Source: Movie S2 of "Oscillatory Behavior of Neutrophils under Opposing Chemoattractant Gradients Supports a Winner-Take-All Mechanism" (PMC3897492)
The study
The authors put primary human neutrophils, isolated from the blood of healthy volunteers, in a microfluidic channel, apply one or two chemoattractants, track single cells and compare their paths with a mathematical model.

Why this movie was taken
It is the single-gradient case, to be compared with a uniform chemoattractant and with two opposing gradients. A linear 0–50 nM gradient of leukotriene B4 (LTB4) is set up across the width of the channel (350 µm) by laminar flow; the text does not say which side is high. Cells sit on fibronectin-coated glass. Transmitted light (the methods say DIC, 10X), no fluorescent marker. Coloured dots and lines are manual tracks of selected cells; the colours only tell tracks apart. Single panel. The methods give one image every 10 s; no clock is printed, and the length of this movie is not stated. Scale bar 50 µm.

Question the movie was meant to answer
How do neutrophils move, and in what direction if any, when one LTB4 gradient is present across the channel?

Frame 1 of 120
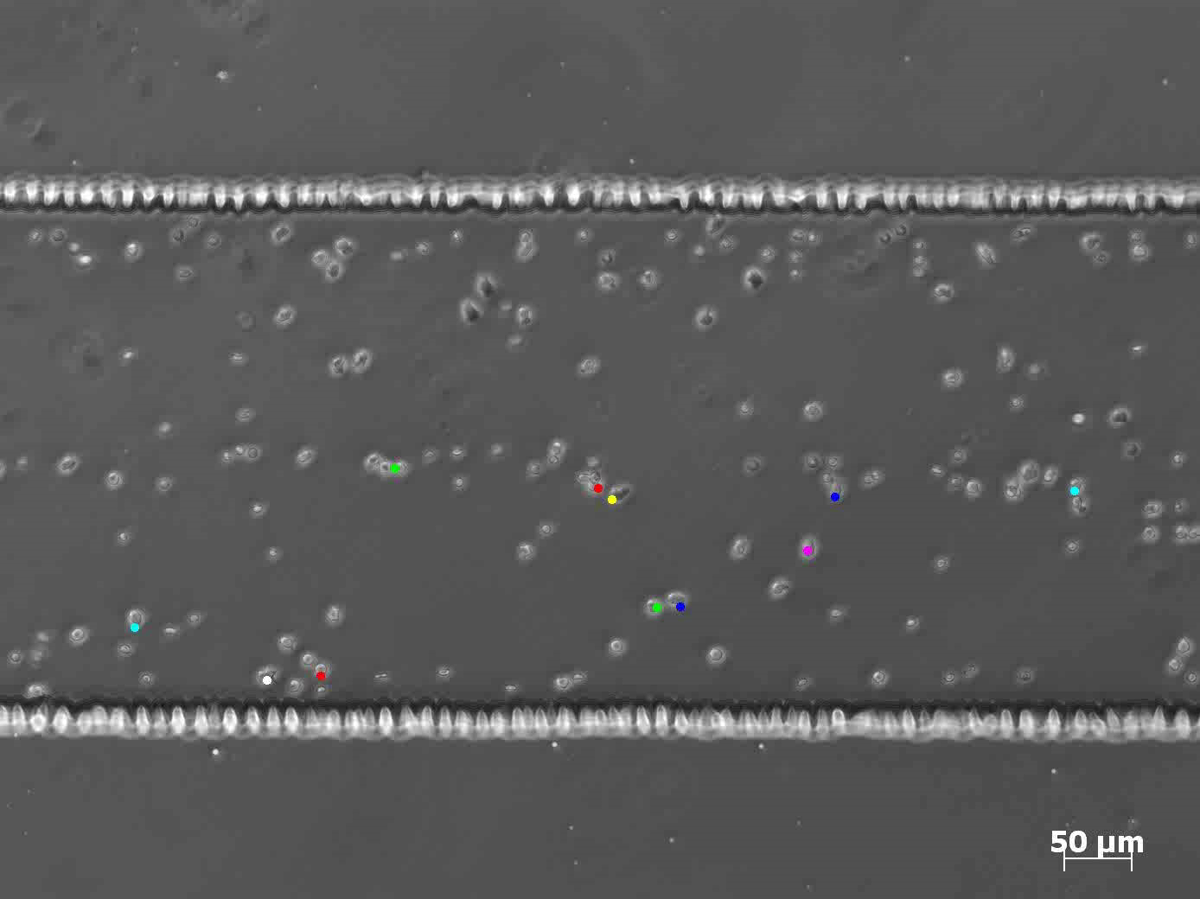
Human neutrophils lie on fibronectin under a steady flow, which maintains an LTB4 gradient from wall to wall. From other work, LTB4 binds BLT1, a Gi-coupled receptor. Its signalling through PI3K and Rac drives Arp2/3-dependent actin growth at the front, while RhoA and myosin II contract the rear and integrins grip the substrate. The gradient rises about 1.4 nM over a 10 µm cell, only some 6% of the mid-channel concentration, so a cell must amplify a small difference in receptor occupancy into one front. The experiment asks whether it does so, and whether it keeps that heading as the background concentration changes along its path. Because flow runs along the channel, drag and chemotaxis should act on different axes.

At the start, the neutrophils are spread across the whole width, with no obvious accumulation on one side only. Many are rounded, so they have probably settled only recently; others are elongated or flatter and darker, which suggests spreading and perhaps early polarity. The smallest round bodies may be contaminating red cells or platelets. The tracked cells start between mid-channel and the wall nearer the scale bar, so they sample only part of the gradient. One frame cannot reveal which side is rich in LTB4.

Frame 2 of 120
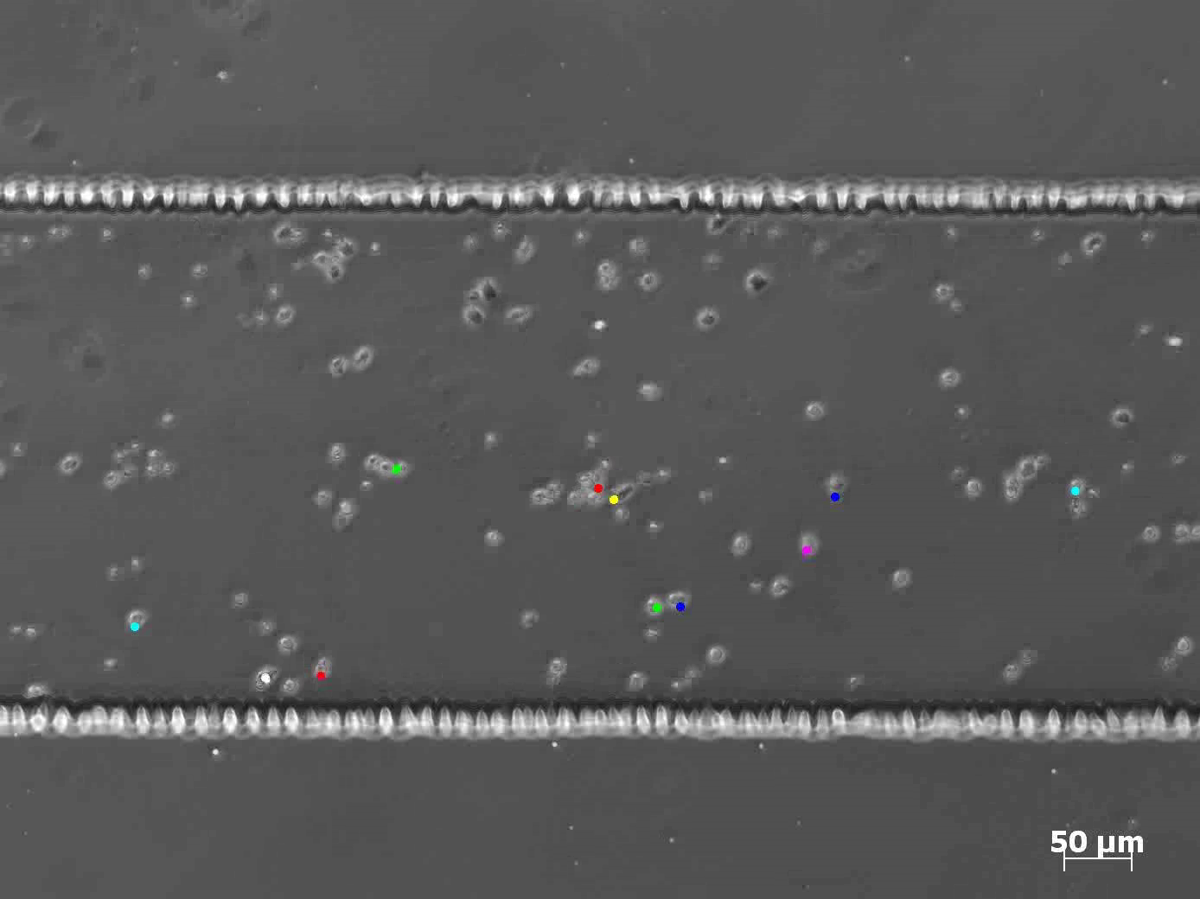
The flow is sorting the population by adhesion before any chemotaxis shows. Many small round cells across the channel are gone or replaced by others within one frame (nominally 10 s). A crawling neutrophil, at roughly 10–20 µm/min in other work, would cover only 2–3 µm in that time, so these cells are being carried by the flow, not migrating. They are probably loosely attached neutrophils or contaminating red cells.

The tracked cells, and most of the larger, darker ones, hold position to within about a micrometre, so their adhesions, presumably β1 and β2 integrins on fibronectin, already resist the drag. A few round cells now sit against the mid-channel cluster, either snagged there or just passing. One or two anchored cells look more drawn out, perhaps early polarisation, but they share no heading.

My earlier reading that the rounded cells had recently settled was too broad: many are not anchored, so only the attached ones can report on the gradient.

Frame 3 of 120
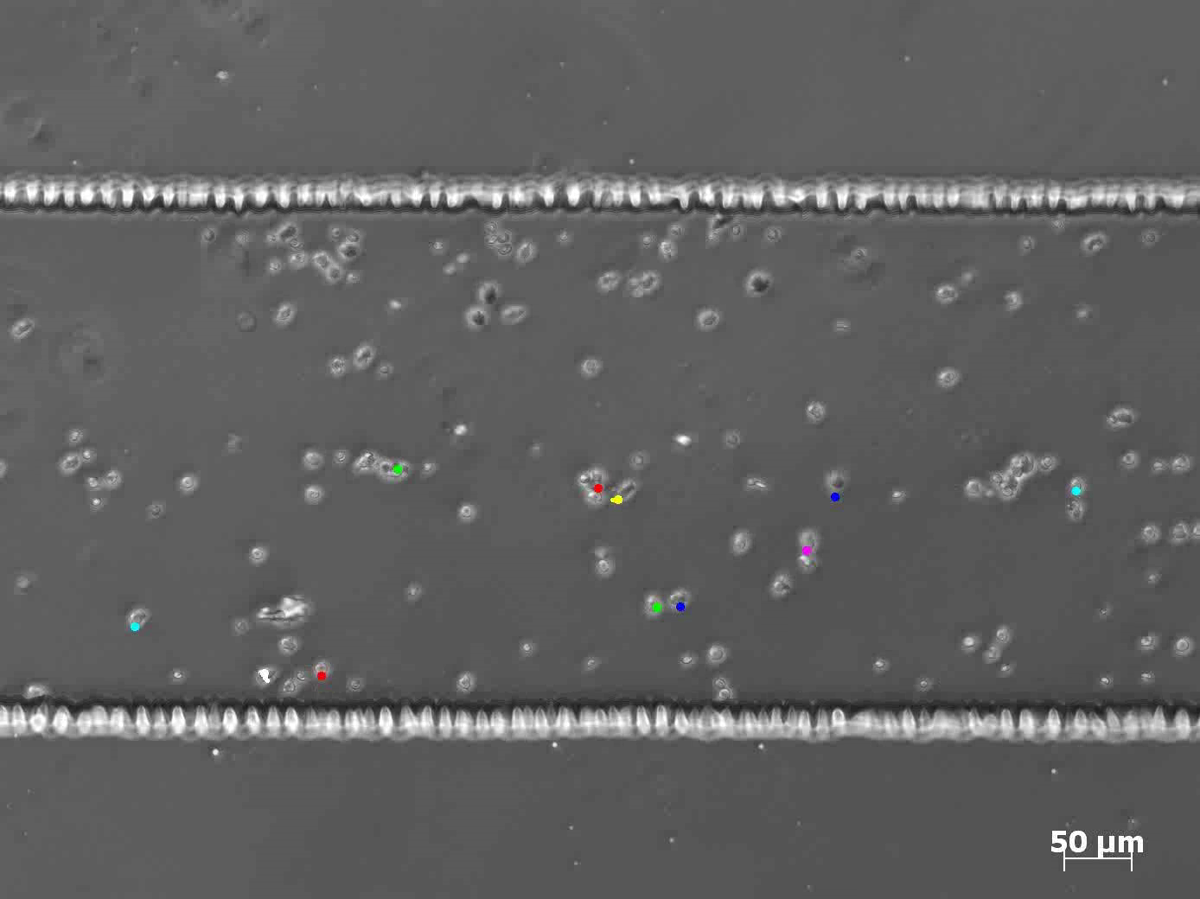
The anchored neutrophils are still holding against the flow, with no shared heading yet, while loosely held cells continue to turn over. The round cells that flanked the mid-channel cluster are gone, leaving a compact group, so they were passing or only briefly held. Elsewhere, new round cells sit beside attached ones, including a magenta-tracked cell. Anchored cells may be catching drifting ones, but these contacts may be transient too.

Most tracked cells stay within about 2 µm. The yellow track lengthens by 3–4 µm along the channel beside an obliquely elongated cell. That could be an early step or drag, but the cell body shifts less than the marker, and this axis says little about the LTB4 gradient.

One untracked cell above the cluster, drawn out before, now looks round. If it is the same cell, its elongation was not a stable front, which would weaken my suggestion of early polarisation. BLT1 signalling may already be active, but no committed, gradient-aligned front is visible.

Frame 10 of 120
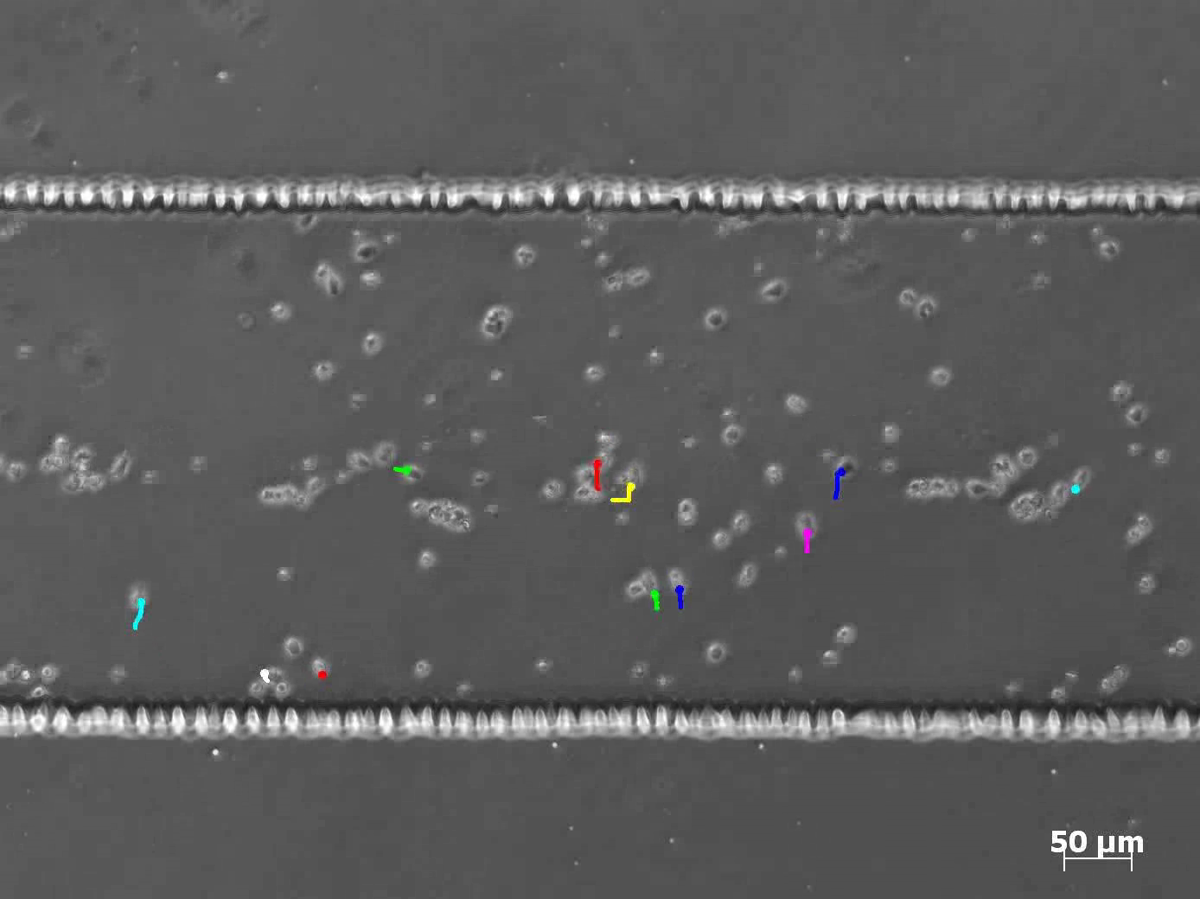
The anchored neutrophils have begun to crawl across the channel, perpendicular to flow, and drag alone would not explain that. Seven tracks lead away from the wall nearer the scale bar, most covering about 10–18 µm in a nominal 70 s; the fastest reach 15 µm/min, a normal crawling speed. Their starts are staggered, so each cell probably polarises when its own front becomes dominant. The yellow-tracked cell turns across the channel after its step along it. The shared heading suggests LTB4 is higher at the opposite wall, with BLT1 signalling biasing actin growth that way.

The response is incomplete. The two tracked cells beside the near wall barely move, perhaps because LTB4 is too low there or they are stuck, and attached cells in the opposite half show smaller, mixed shifts.

Round cells have joined into strings near mid-channel that persist over several frames. Anchored cells can therefore hold drifting ones, possibly through L-selectin–PSGL-1 bonds, so not all contacts are as transient as I suggested.

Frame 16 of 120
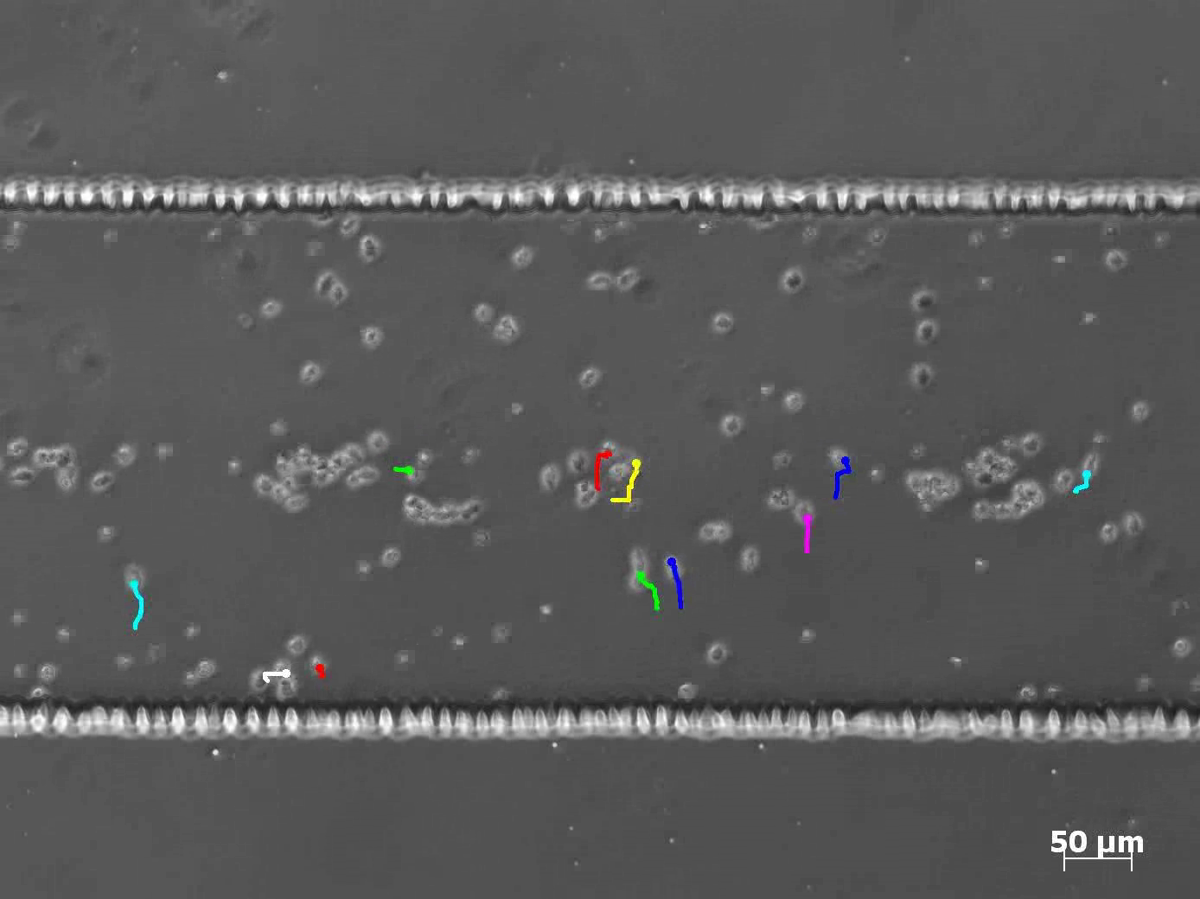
The neutrophils between the near wall and mid-channel keep climbing toward the opposite wall, so the heading outlasts a first burst of polarity. The leading blue-tracked cell gains about 21 µm in a nominal minute, the left cyan- and yellow-tracked cells about 14–18 µm, and magenta keeps its earlier pace of about 11 µm/min. The leader's green-tracked neighbour, now drawn out along its path, veers but still advances, as expected if competing protrusions are biased by LTB4 and not locked to one direction.

Nearer mid-channel, the response is more mixed. The red- and right blue-tracked cells sidestep along the channel and climb only about 8 µm. Crowding or drag could explain this, as could BLT1 nearing saturation (its dissociation constant is about 1 nM in other work [PMC2600610]). A few untracked cells just past mid-channel also climb, but those beyond about 60% of the width share no heading.

The white-tracked near-wall cell shifts along the channel among its neighbours, by less than its 15 µm marker track suggests, and has not begun to climb. Mid-channel strings thicken into clumps, some cells arriving within single frames, so flow capture contributes more clearly than LTB4-relay swarming.

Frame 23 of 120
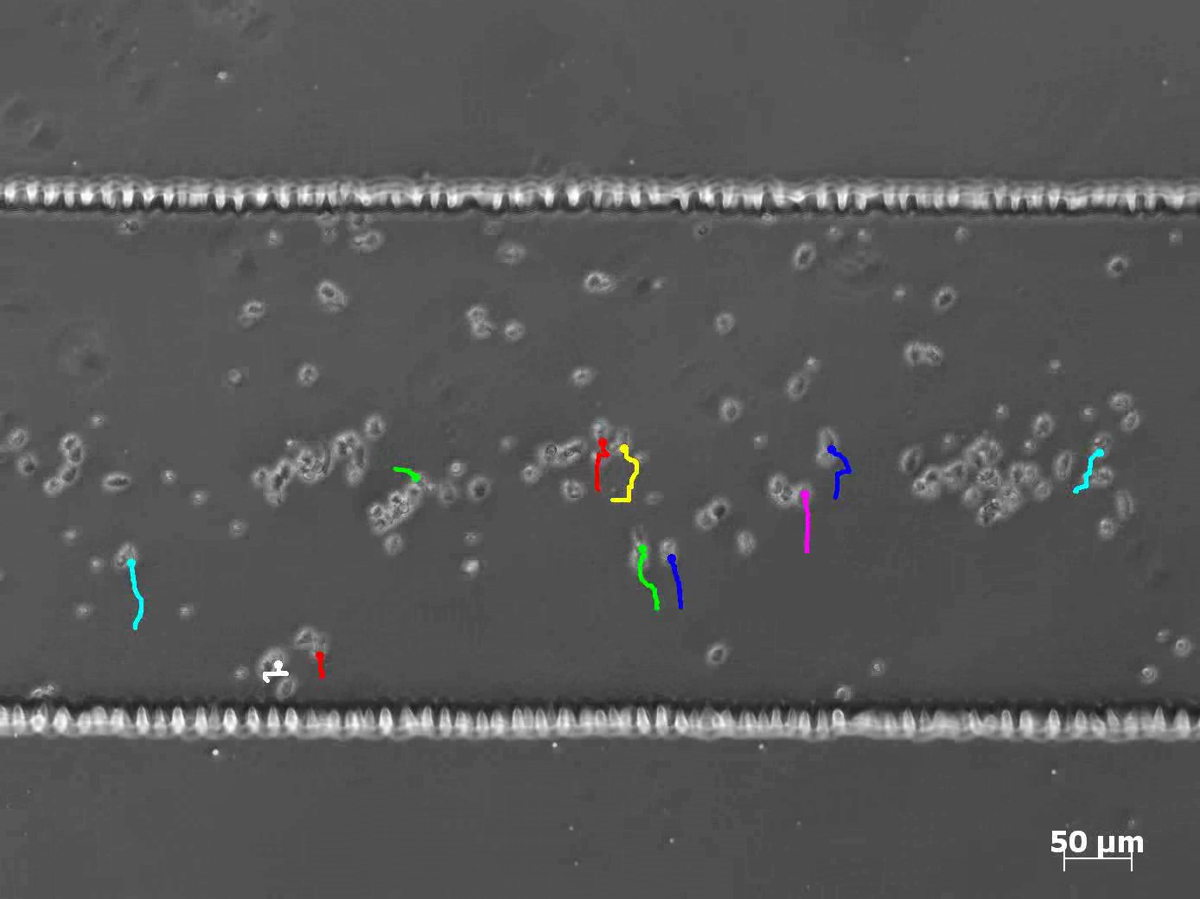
The neutrophils keep heading toward the opposite wall, but each advances in its own stop-and-go rhythm. In a nominal 70 s the lower green-tracked cell gains about 20 µm and the left cyan-tracked cell 15 µm, while blue, the earlier leader beside green, almost stalls. Two neighbours at similar LTB4 behaving so differently suggests cycles of front extension and rear release within each cell, not a local change in attractant.

Mid-channel cells also climb: magenta and right cyan gain about 17–18 µm, and red and right blue turn back along the channel while advancing. This weakens steady drag and BLT1 saturation as explanations for the earlier sidesteps; fluctuating protrusions steered by LTB4 fit better. The red-tracked near-wall cell now climbs about 10 µm, so it was delayed, not unresponsive.

The mid-channel green-tracked cell drifts the opposite way, toward a clump. One string folds into a compact clump and another aggregate loosens, so these contacts rearrange easily. The few untracked cells just past mid-channel climb with the tracked ones, whereas single cells nearer the opposite wall barely move across the channel.

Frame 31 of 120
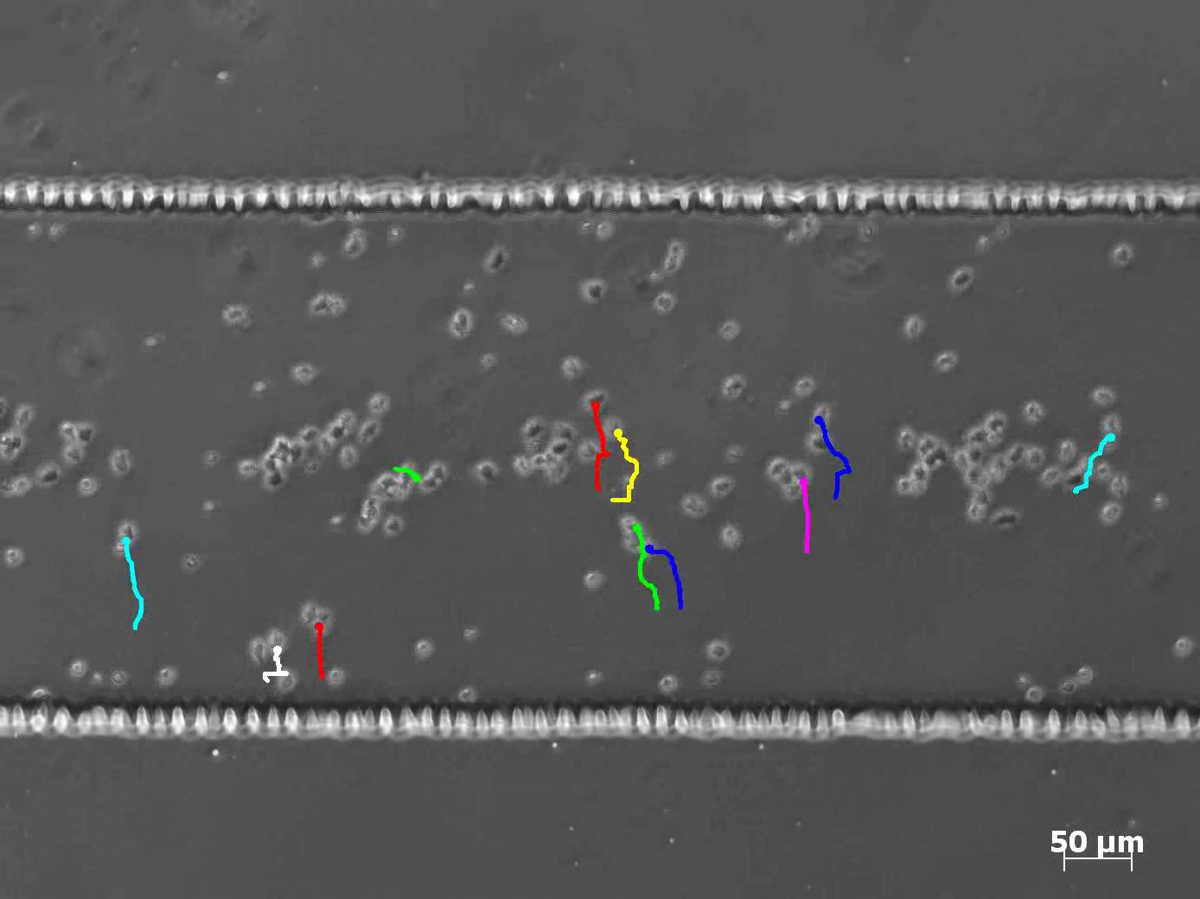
Chemotaxis has now recruited the late starters. The two near-wall neutrophils climb away from that wall, red by about 22 µm and white by about 11 µm in a nominal 80 s. This weakens my idea that LTB4 was too low there; if this is the low side, the relative gradient is steepest there, so slow polarisation or adhesion better explains their delay.

Past mid-channel, the leading red-tracked cell advances about 29 µm, its fastest climb so far, and right blue about 24 µm. If the opposite wall is rich, red is near 30 nM and still keeps its front biased, further evidence against saturation at this level. Yellow and magenta gain only 10–12 µm, so pace still varies between cells.

Lower blue turns along the channel and ends just behind green. It moves gradually, so it is probably crawling, but contact, drag or LTB4 relay could all contribute.

Clumps loosen mid-channel, and one string's end cell climbs with the tracked cells, so some aggregated cells probably respond. The mid-channel green-tracked cell stays in its clump, and single cells nearer the opposite wall still share no heading.

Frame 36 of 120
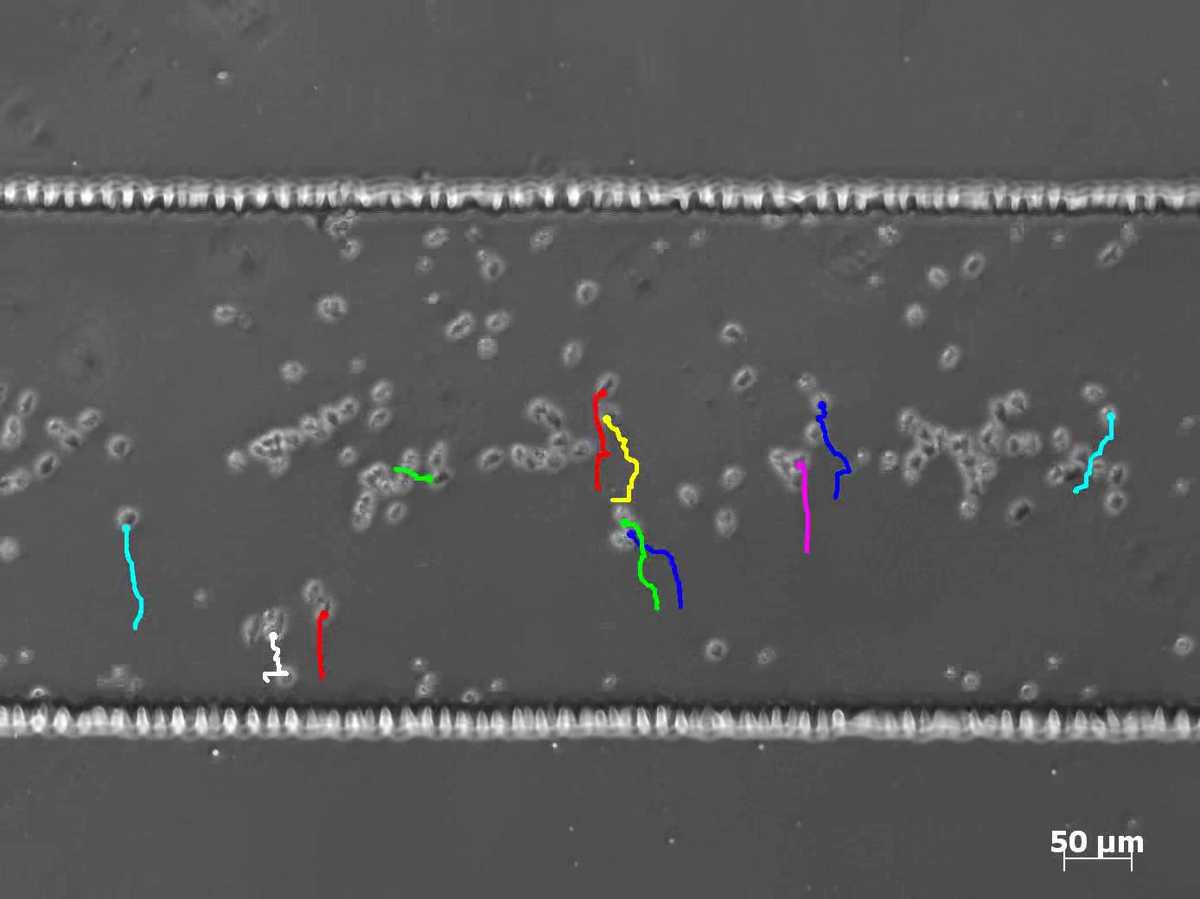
The neutrophils have settled into a more even climb: ten of the eleven tracked cells move closer to the opposite wall. Nine gain about 10–16 µm across the channel in a nominal 50 s, or 11–19 µm/min, whether they started beside the near wall or are already past mid-channel. Similar advances at such different positions suggest that BLT1 signalling reads the slope across each cell while adapting to the background level.

Sideways steps differ between cells: yellow and the lower green–blue pair shift one way along the channel, leading red the other. Drag would push them all downstream, so this weakens it as the explanation for lower blue's turn and favours fluctuating fronts. Lower blue stays against green and shares its sidestep, so contact or LTB4 relay may couple them.

Mid-channel green still slides along its clump without climbing, and a neighbouring clump opens into a hook, so cell–cell adhesion probably competes with chemotaxis. Just past mid-channel the bias is not confined to tracked cells: about half the untracked ones there gain more than 5 µm. Nearer the opposite wall only about one in five does, so saturation, a shallower relative gradient or a difference between cells remains possible there.

